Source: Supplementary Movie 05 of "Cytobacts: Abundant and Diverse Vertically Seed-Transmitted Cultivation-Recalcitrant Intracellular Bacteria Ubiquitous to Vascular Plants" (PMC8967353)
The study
The authors survey over 100 genera of field plants for bacteria living within healthy tissues, using live bright-field microscopy of fresh sections, alongside culturing and 16S rRNA gene sequencing.

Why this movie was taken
It is one of the example movies from the plant survey. The table links it to tomato (Solanum lycopersicum), stem or petiole; which of the two is not stated. Tender shoot tissue was surface-sterilised, cut free-hand into sections about 30–50 µm thick, rinsed, and mounted in filtered sterile water or dilute safranin (which one is not stated for this movie). Bright-field, 100× oil objective (1000× overall). There is no fluorescent marker. Single view; the printed clock runs from 00:00:00 to 00:00:20, probably h:min:s. Many frames are repeats. No scale bar.

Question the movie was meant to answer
Are small particles visible in the fresh tissue, where are they relative to the cells, and do they move?

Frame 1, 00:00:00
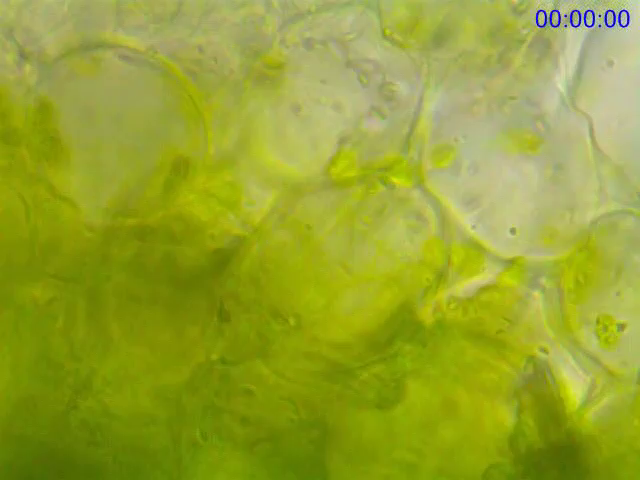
These are the thin-walled, green ground-tissue cells of a tomato stem or petiole, probably cortical parenchyma. In intact cells of this type, a large vacuole presses the cytoplasm and chloroplasts into a thin layer against the wall. Actin and myosin drive streaming within that layer, and turgor keeps the cells rounded, with spaces where neighbours meet. Here curved walls enclose pale, mostly empty-looking interiors, and chlorophyll picks out plastids along the walls, especially where cells meet. The denser pigmented region is probably thicker, overlapping tissue.

Small dark particles lie within the outlines of several pale cells, including a distinct one just inside the curved lower wall of a large cell. In its neighbour, a granular pigmented body, perhaps a chloroplast or a damaged clump of plastid material, has a dark particle at its edge. The particles could be bacteria, but mitochondria, oil bodies, plastid fragments or debris released by the knife could look similar. Some cells may have been cut open, so a pale interior could be a vacuole or mounting fluid, and a particle could lie above or below the cell.

The movie tests whether these particles move. Random jiggling would indicate free suspension, shared directional travel streaming or flow, and independent sustained runs would favour swimming bacteria. One frame cannot show which, or whether these cells are alive.

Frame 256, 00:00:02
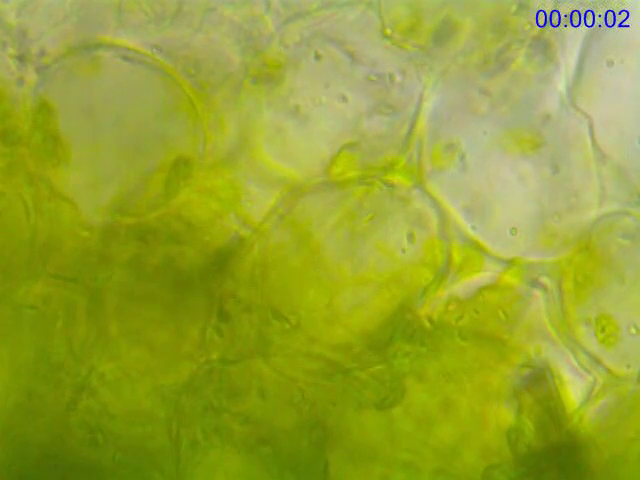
Many of the small particles are free to move in fluid, while the cell walls and most chloroplasts hold their places. In the pale cell above the three-way wall junction, a loose cluster of oval to short-rod particles keeps rearranging, and individual particles turn and change spacing. Below the junction, paired elongated particles also shift, and two dark ones come into view near the side wall. These changes differ between neighbours, so bulk flow or one shared cytoplasmic stream is unlikely. Brownian motion, perhaps with weak swimming, fits better; I cannot follow a sustained run.

The distinct particle near the curved wall barely moves, so it is probably attached or trapped. The particle beside the granular pigmented body now appears separated from it, suggesting their contact was incidental.

The rod-like shapes make bacteria more plausible, but mitochondria or released organelle fragments remain possible. Focus also shifts by the end, so some appearances may be depth changes, and location inside intact cells is unproven.

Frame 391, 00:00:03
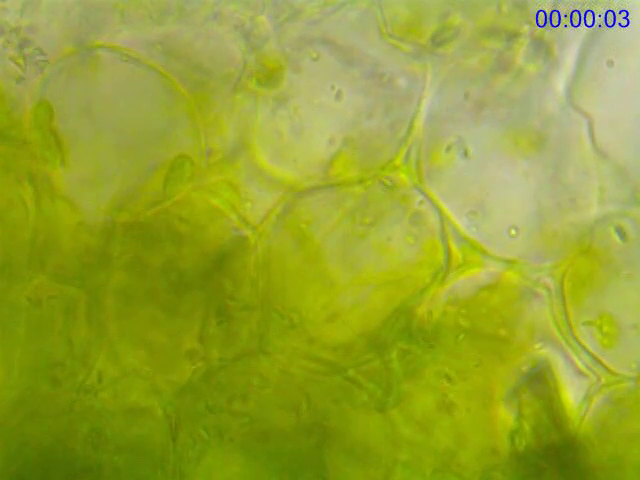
The small particles keep moving independently while the walls and the large chloroplasts stay put, which again points to free suspension rather than streaming. Below the three-way wall junction, the elongated pair separates and fades within about a second. Because this starts before the main focus shift, the particles have probably tumbled or drifted in depth. The cluster above the junction also thins out, leaving a close pair farther from the wall. I see no sustained run, so Brownian motion still explains most of this.

A short rod sharpens against the edge of the granular pigmented body that faces the cell wall. It lies opposite the particle that moved away earlier and grows out of a faint smudge already there, so focus has probably revealed a particle already at that edge. It keeps its place, as an attached rod would. The particle near the curved wall also holds its place.

Late refocusing resolves lens-shaped chloroplasts lining the round cell's wall, consistent with thin peripheral cytoplasm. It also sharpens a second short rod within the outline of the cell that holds the granular body, under its arched upper wall. That rod was already a blurred dark shape there, so its sharpening need not mean arrival.

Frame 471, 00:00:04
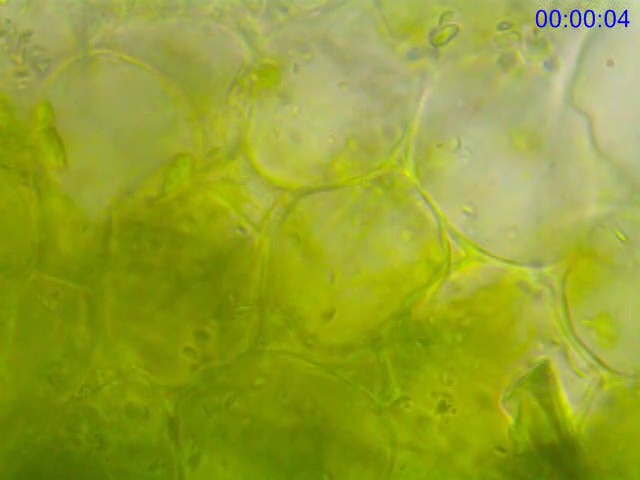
The clearest motion is rotational: the short rod under the arched wall, within the same cell outline as the granular pigmented body, swings back and forth, from steeply tilted to nearly upright to strongly slanted, while staying within about a body length of the same spot. The nearby walls do not turn with it, so it is probably suspended in fluid and buffeted by Brownian motion. A swimming bacterium would be expected to travel, though a loosely tethered cell could also pivot. The rod at the granular body's wall-facing edge does not swing this way; it stays crosswise in the same place and only turns from dark to bright with focus.

Most other changes come from focusing deeper or shallower. A compact clump of rounded particles sharpens in the green tissue near the dark torn-looking fragment and holds its position, while a smaller group beside it fades; several oval particles also resolve near a wall in the denser tissue. These could be bacterial aggregates, but clustered organelles or plastid debris fit too. The particle by the curved wall blurs out, so its loss need not mean detachment. No particle makes a sustained run.

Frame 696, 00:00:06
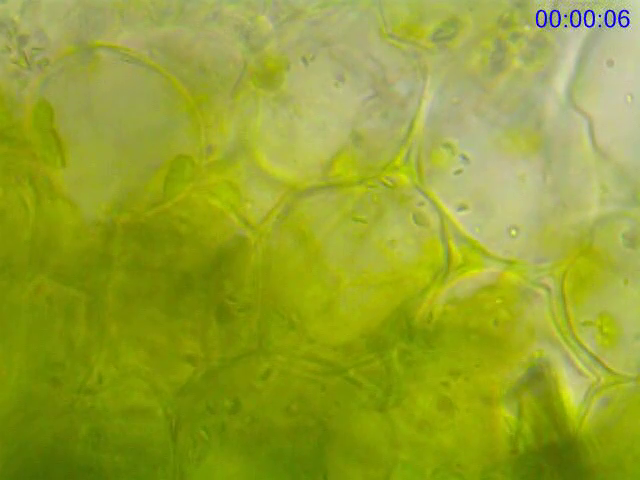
The section's fixed architecture comes through this interval unchanged: as focus goes deeper and then returns, the chloroplasts lining the round cell's wall reappear where they were. Any streaming in that thin cytoplasm is too weak to carry them over these seconds, or the cells were damaged by cutting.

The clump beside the torn fragment seems to open into separate particles, then tighten again before vanishing as focus returns. That reversal suggests a stack of particles at several depths, not dispersal. The lens-shaped body near the fragment, possibly a chloroplast seen edge-on, also comes and goes with focus.

In the large cell with the particle by the curved wall, an oval particle near that wall turns from crosswise to steeply tilted within about a second at the deepest level, where focus barely changes. That is rotation of the particle, as expected for Brownian suspension. Several short dark particles then resolve in a new arrangement, though identities are lost between planes. The rod at the granular body's wall-facing edge stays in place, bright in the deeper views and dark again when focus returns, which favours attachment over a brief touch.

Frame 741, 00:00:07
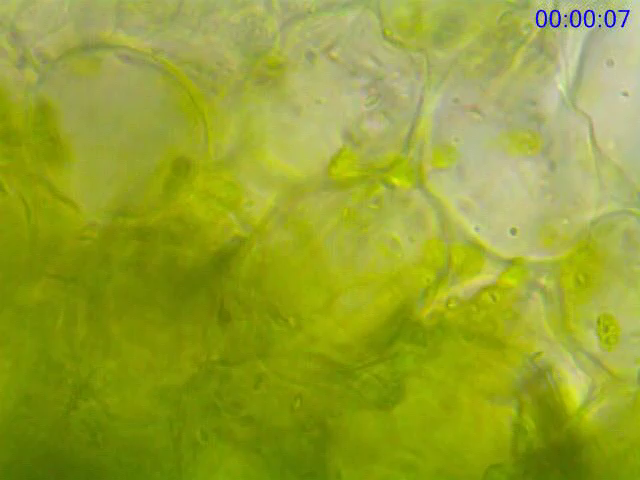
The main gain is a better identity for the granular pigmented body: as focus moves to another depth, it resolves into a compact oval dotted with dark grains, much like a chloroplast with grana or small starch grains. That makes my alternative of a damaged plastid clump less likely. The dark rod at its wall-facing edge shortens to a soft spot at a small focus step, keeps its place, and fades only with the largest focus change. It has therefore probably gone out of depth rather than drifted off, so attachment remains the better reading.

The particle by the curved wall holds its place throughout, its bright centre turning dark only with focus, so it also looks attached or trapped. The short particles below the junction fade from their earlier arrangement; with focus changing, I cannot separate drift from depth.

Further chloroplasts sharpen in that cell and around the wall corner as the round cell's blur, consistent with peripheral cytoplasm sampled at different heights. Two small refractile particles also resolve beside the pale gap below the corner, perhaps bacteria or organelles. No particle makes a sustained run.

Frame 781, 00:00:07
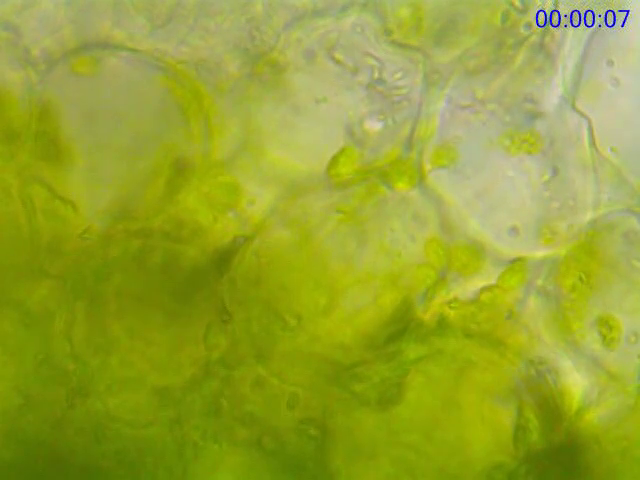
The pale cell above the three-way wall junction holds a crowd of slender, elongated particles, several lying nearly side by side, close to its side wall. They sharpen as focus changes, along with the neighbouring chloroplasts, so this is a newly sampled depth rather than bacteria arriving or multiplying. Their fairly uniform rod shapes strengthen the bacterial reading, though elongated mitochondria could look similar, and the focus drift hides how much each one moves.

A chloroplast in the large cell that holds the particle by the curved wall resolves into a grainy body without shifting, consistent with grana or small starch grains. Along the pale gap below the wall corner, one of the two refractile particles now overlaps a sharpening chloroplast; my earlier reading of both as bacteria or organelles should include a starch grain for that one. The particle by the curved wall holds its place as it blurs. Two small particles also resolve near that cell's side wall, but no sustained run is visible.

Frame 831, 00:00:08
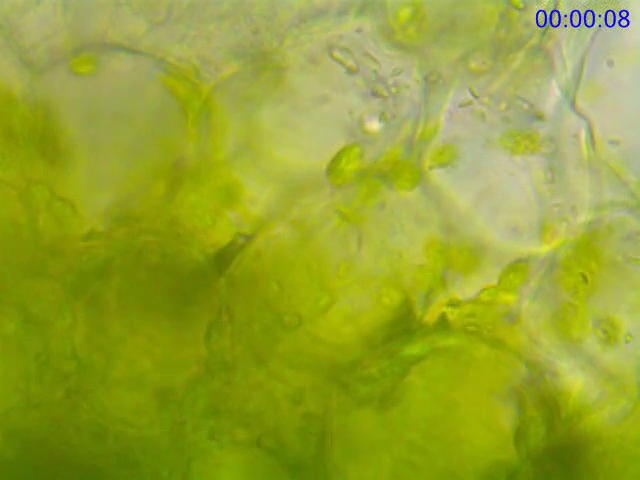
Rod-shaped particles are now resolved on both sides of the shared wall, as focus reaches another level of the tissue. In the large cell that holds the particle by the curved wall, several slender rods sharpen across its far end, beyond the grainy chloroplast. They cross and change angle relative to one another while that chloroplast holds its place, so at least some are probably free in fluid and turning by Brownian motion. Their similar size and form favour bacteria, though elongated mitochondria remain possible, and they could lie over or under the cell rather than inside it.

In the cell across the wall, the near-parallel rods give way to longer outlines and dark grains. Depth change and tumbling probably both contribute. Small particles also resolve along the large cell's side wall, while the particle by the curved wall fades with focus without shifting.

A small particle appears beside the granular pigmented body, now separate from it, but its route is not visible. No particle makes a sustained run.

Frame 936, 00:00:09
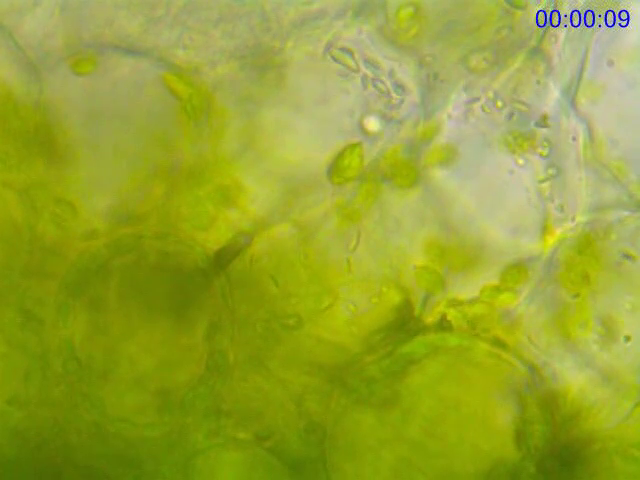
The large cell's edge now shows a row of small, rounded to short-rod bodies, running from the grainy chloroplast to the wall corner. They lie between the pale interior and the outer wall line, so they could be mitochondria or other organelles in peripheral cytoplasm, or bacteria in that layer or in a space between walls. They sharpen with focus and then mostly keep their order, showing neither streaming nor a sustained run.

The rods across that cell's far end behave differently: they keep changing angle and spacing after the row has sharpened, while the chloroplast stays put. Brownian tumbling in fluid still fits best.

Across the shared wall, the crowd resolves into lens-shaped outlines in a loose chain. The largest, nearly chloroplast-sized and holding its place, is more likely a pale plastid or other plant body than a bacterium, so my bacterial reading of that crowd should not cover every member. The round refractile body nearby also stays still, perhaps an oil droplet or starch grain.

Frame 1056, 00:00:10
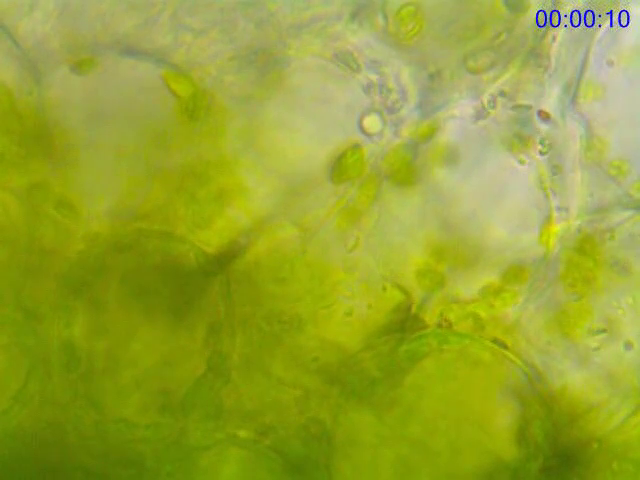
Several bodies in the row along the large cell's side wall are not fixed. Before the focus moves far, a short rod partway down swings between slanted and crosswise, and its rounded neighbours shift beside it. This weakens my earlier reading that the row mostly keeps its order. Local, uncoordinated motion suggests loose particles in a thin fluid layer, perhaps bacteria or freed mitochondria, rather than organelles carried by a shared stream. Most then fade with focus, leaving a thin, continuous pigmented strand along the cell edge, probably peripheral cytoplasm or plastid material lining the wall.

Across the far end, one slender rod turns from slanted to nearly parallel with that cell edge, then mostly holds that angle. Nearby particles regroup, while the grainy chloroplast stays put. Brownian tumbling still fits, with no sustained run.

The round refractile body gains a sharp rim without moving, favouring an oil droplet or starch grain. A compact pigmented body also resolves near the wall; its identity is unclear.

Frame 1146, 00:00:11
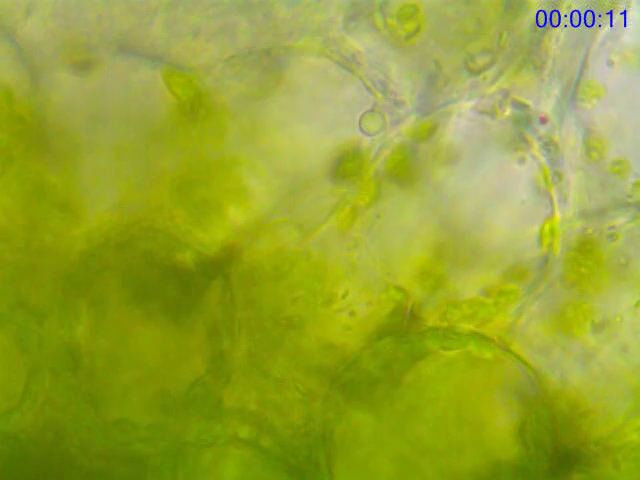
The large cell's peripheral layer is now sampled at a depth where it reads as a living-cell arrangement, though that does not prove the cell is alive: a thin pigmented strand hugs the side wall, and the bright swelling at its lower end resolves into a narrow chloroplast seen nearly edge-on. The strand sharpens without sliding, so there is still no sign of streaming. Chloroplasts also sharpen along the round cell's wall.

Most of the small bodies still in view lie just outside this strand, possibly in a space between walls or in the neighbouring cell's cytoplasm, while a single one sits on the inner side; overlap in depth prevents a firm placement. The rods at the far end still shift beside their stationary neighbours, but focus change obscures how much is tumbling.

The compact pigmented body shrinks from an oval to a small round spot while holding its place. Its reddish tint, which chlorophyll would not give, may mark a carotenoid-rich or stained granule, but the tint strengthens as focus moves, so part of it may be optical. No sustained run is visible.

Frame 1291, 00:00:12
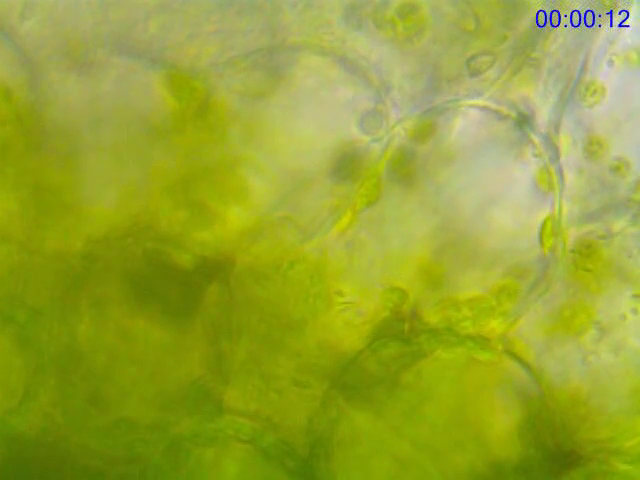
The large cell now shows how its contents are arranged at the level of its wall. Two chloroplasts lie flat against the inner face of a smooth, continuous wall, one of them clearly lens-shaped, around a pale interior almost free of particles. Thin peripheral cytoplasm around a vacuole would look like this, though a cut, fluid-filled cell could too. The chloroplasts do not slide, so streaming remains undetected. What I called a cytoplasmic strand now continues into the wall line, so much of it is probably wall with a thin pigmented lining.

As this plane sharpens, the last far-end particles lie across or just beyond the wall line and the side-wall row lies outside it, before both fade. At this level, then, they seem to belong between the cells or in a neighbour rather than in the large cell's interior. The wall may slope, so a different placement at their own depth is possible.

Motion persists in the green cell below the junction, beside a small dark brown fragment. There a particle group briefly reads as a dark, steeply tilted rod, then regroups as slanted and crosswise pieces, partly obscured by refocusing. Brownian tumbling still fits, and I see no sustained run.

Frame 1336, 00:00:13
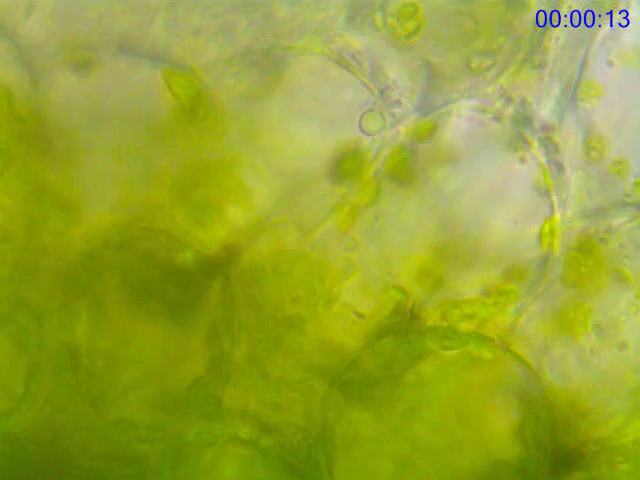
The tissue itself is steady for most of this interval: the large cell's wall and its two flattened chloroplasts hold their places, with no sign of streaming. Meanwhile the small particles in the green cell below the junction, beside the small dark brown fragment, keep changing angle and spacing. Because this rearrangement happens while the nearby wall stays sharp, it is better evidence of real tumbling than the earlier refocused views. A single dark, slanted rod remains distinct there at the end, after focus has moved. Brownian motion still explains it, with no sustained run.

Late refocusing brings back small dark bodies around the wall corner and down the large cell's side. Several lie between its pigmented lining and the neighbouring wall, others on the inner side. Their return supports a separate depth, and those between the walls could be bacteria in an intercellular space, though organelles in overlapping cytoplasm remain possible. A similar cluster resolves at the other wall junction, beside the round refractile body, which regains its sharp rim without moving.

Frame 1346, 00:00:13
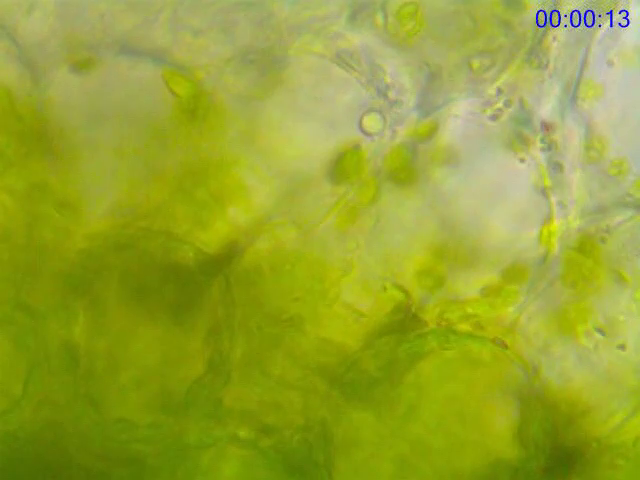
The small bodies around the large cell hold their places through this fraction of a second and sharpen together with refocusing, so they were already there and have not arrived or multiplied. Beside the wall corner, the group at the cell's far end resolves into several discrete, rounded particles of similar size, straddling the faint upper wall line. They could be short bacteria, some seen end-on, but mitochondria or released organelle fragments would look much the same. Others stay strung along both sides of the pigmented lining, so their compartment remains unresolved.

Two dark particles also sharpen in the pale cell across the lower side wall with little displacement, which suggests hindered movement or simply too short a view. The slanted rod in the green cell below the junction fades, probably through depth change rather than swimming. A compact reddish-brown body sharpens at the round cell's wall, perhaps a pigmented granule. Chloroplasts keep their positions, so streaming remains undetected, and no sustained run is visible.

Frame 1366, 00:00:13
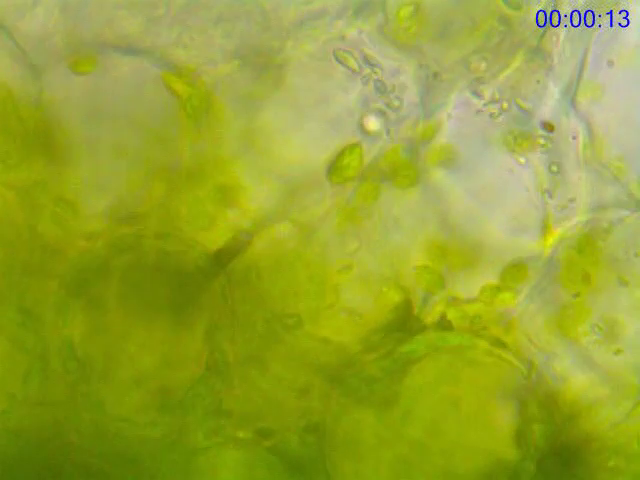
The pale bodies across the shared wall return as a loose chain of lens-shaped to oval outlines, with the largest again at the end farthest from the round refractile body. The arrangement resembles the one resolved about four seconds earlier, so much of this group is probably held in place, as pale plastids or other plant bodies would be. Attached bacteria remain possible for the smaller members.

Along the large cell's side wall, one rounded body outside the pigmented lining changes from a dark disc to a bright-centred ring without moving. It is therefore a clear, refractile body seen at a new depth, perhaps an oil body or a rounded bacterium. The reddish body near the wall corner is a sharp oval again, so its earlier shrinkage was probably only a focus effect.

Small particles at the far end resolve in new orientations, but refocusing hides any tumbling. Chloroplasts sharpen along the lower wall without sliding, and no sustained run is visible.

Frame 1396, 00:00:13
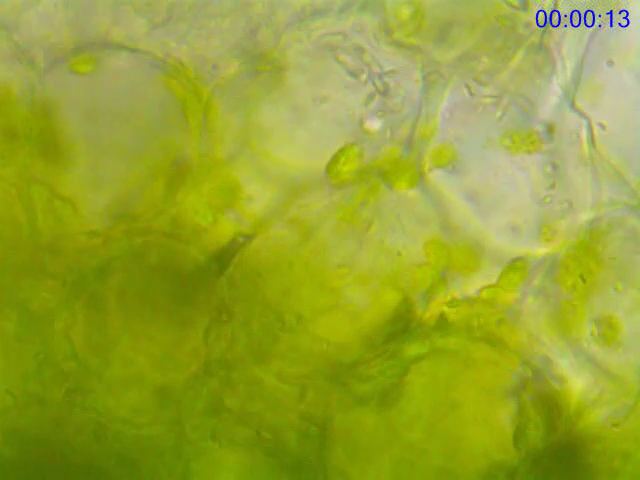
The two crowds of small particles respond differently as focus moves back to another level. Across the shared wall, the lens-shaped outlines shrink to slender rods in much the same places, with a crossed pair near the round refractile body. My earlier separation of rods from lens-shaped bodies was therefore too firm: some are probably the same objects seen at different heights, and outline alone cannot identify bacteria. At the large cell's far end, the rods regroup and change angle, some of them before the largest focus step, so Brownian tumbling continues there.

The grainy chloroplast sharpens into distinct dots without sliding, and the pigmented streak at the lower end of the side wall becomes a faint, grainy oval, supporting its reading as a chloroplast. In the pale cell across the lower side wall, the granular body regains its oval outline. A clear rod lies along its wall-facing edge, while a separate dark rod beyond the body shows briefly and is then lost, by tumbling or depth. Streaming remains undetected, and no sustained run is visible.

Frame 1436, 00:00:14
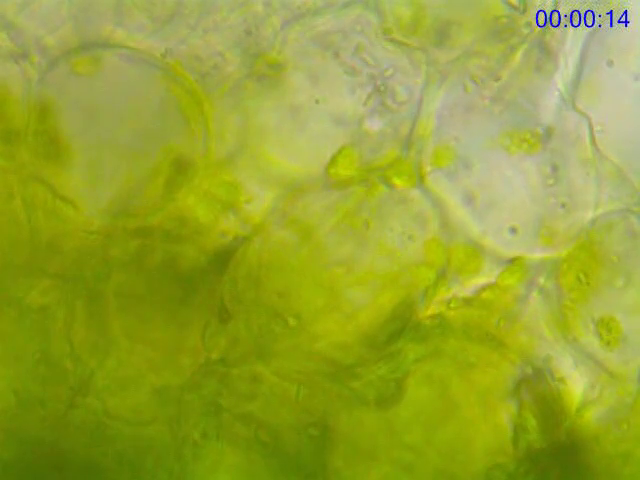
A short dark rod in the pale cell below the junction gives the clearest sign of free motion. It comes into view steeply tilted, stays near one spot, then shortens to little more than a dot and fades while the nearby chloroplasts hold their places. Turning end-on by Brownian tumbling would produce that sequence, though focus is changing too and may contribute. At the large cell's far end, the loose group of rods thins to a close pair whose angle and spacing keep changing, without a sustained run.

Across the shared wall, the crossed pair becomes a star-like cluster of rods meeting near one point. It stays in place, so these particles may be stuck together, as bacteria or clumped organelles could be, but overlap in depth would look similar.

The particle by the curved wall turns dark and sharp exactly where it was, still consistent with attachment. Chloroplasts, including the grainy one and the granular body, do not slide, so streaming remains undetected.

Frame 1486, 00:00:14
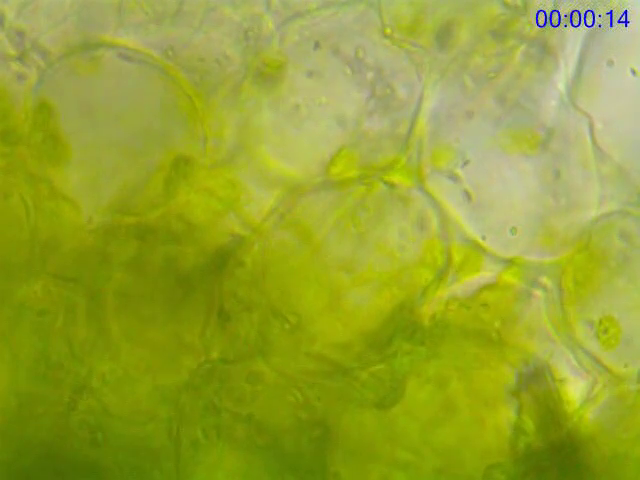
The tissue's wall framework and its small particles are mostly being sampled at a new level. Below the large cell, two neighbouring cell walls sharpen into separate lines that enclose a pale, tapering strip, probably an intercellular space of the kind parenchyma forms where cells round off. I see no clear moving particles within it.

Across the shared wall, the star-like cluster loses its radiating form, and scattered oval bodies resolve around the remaining dark material. That weakens my idea that its rods were stuck together; overlap at several depths, perhaps with some tumbling, now seems likelier.

In the large cell, two dark rods sharpen at different slants near the side wall, and a small dot appears beside the curved wall and stays there for several views. The original particle by that wall turns from dark to bright-centred without shifting, still consistent with attachment. The granular body also stays put, with no visible streaming. I see no sustained run, so swimming remains unsupported.

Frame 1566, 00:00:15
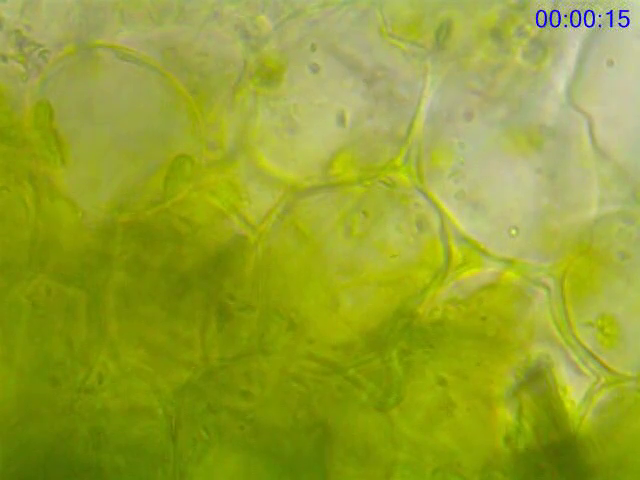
The tissue is now sampled where its wall junctions are clearest: below the large cell, the paired wall lines meet a third, curved wall in a Y-shaped corner, as rounded parenchyma cells do. The strip between the lines still looks like an intercellular space, though the two faces of one thick wall could look similar. No clear particles move within it. Lens-shaped chloroplasts sharpen along the round cell's wall without sliding, so streaming remains undetected.

The dot that had lingered beside the curved wall is lost early, before most of the refocusing, so it was probably loose and drifted out of depth. The original particle there keeps its place. At the granular body's wall-facing edge, a short dark rod extends crosswise again, at the edge and in the pose seen at 00:00:03–00:00:06, and stays in contact. The return is most simply the same rod coming back into focus, which would make the contact long-lived: an attached bacterium or organelle fragment, or a projection of the chloroplast itself.

In the green cell below the wall corner, slanted dark rods come into view and are gone within a fraction of a second, through tumbling or depth change. No sustained run is visible.

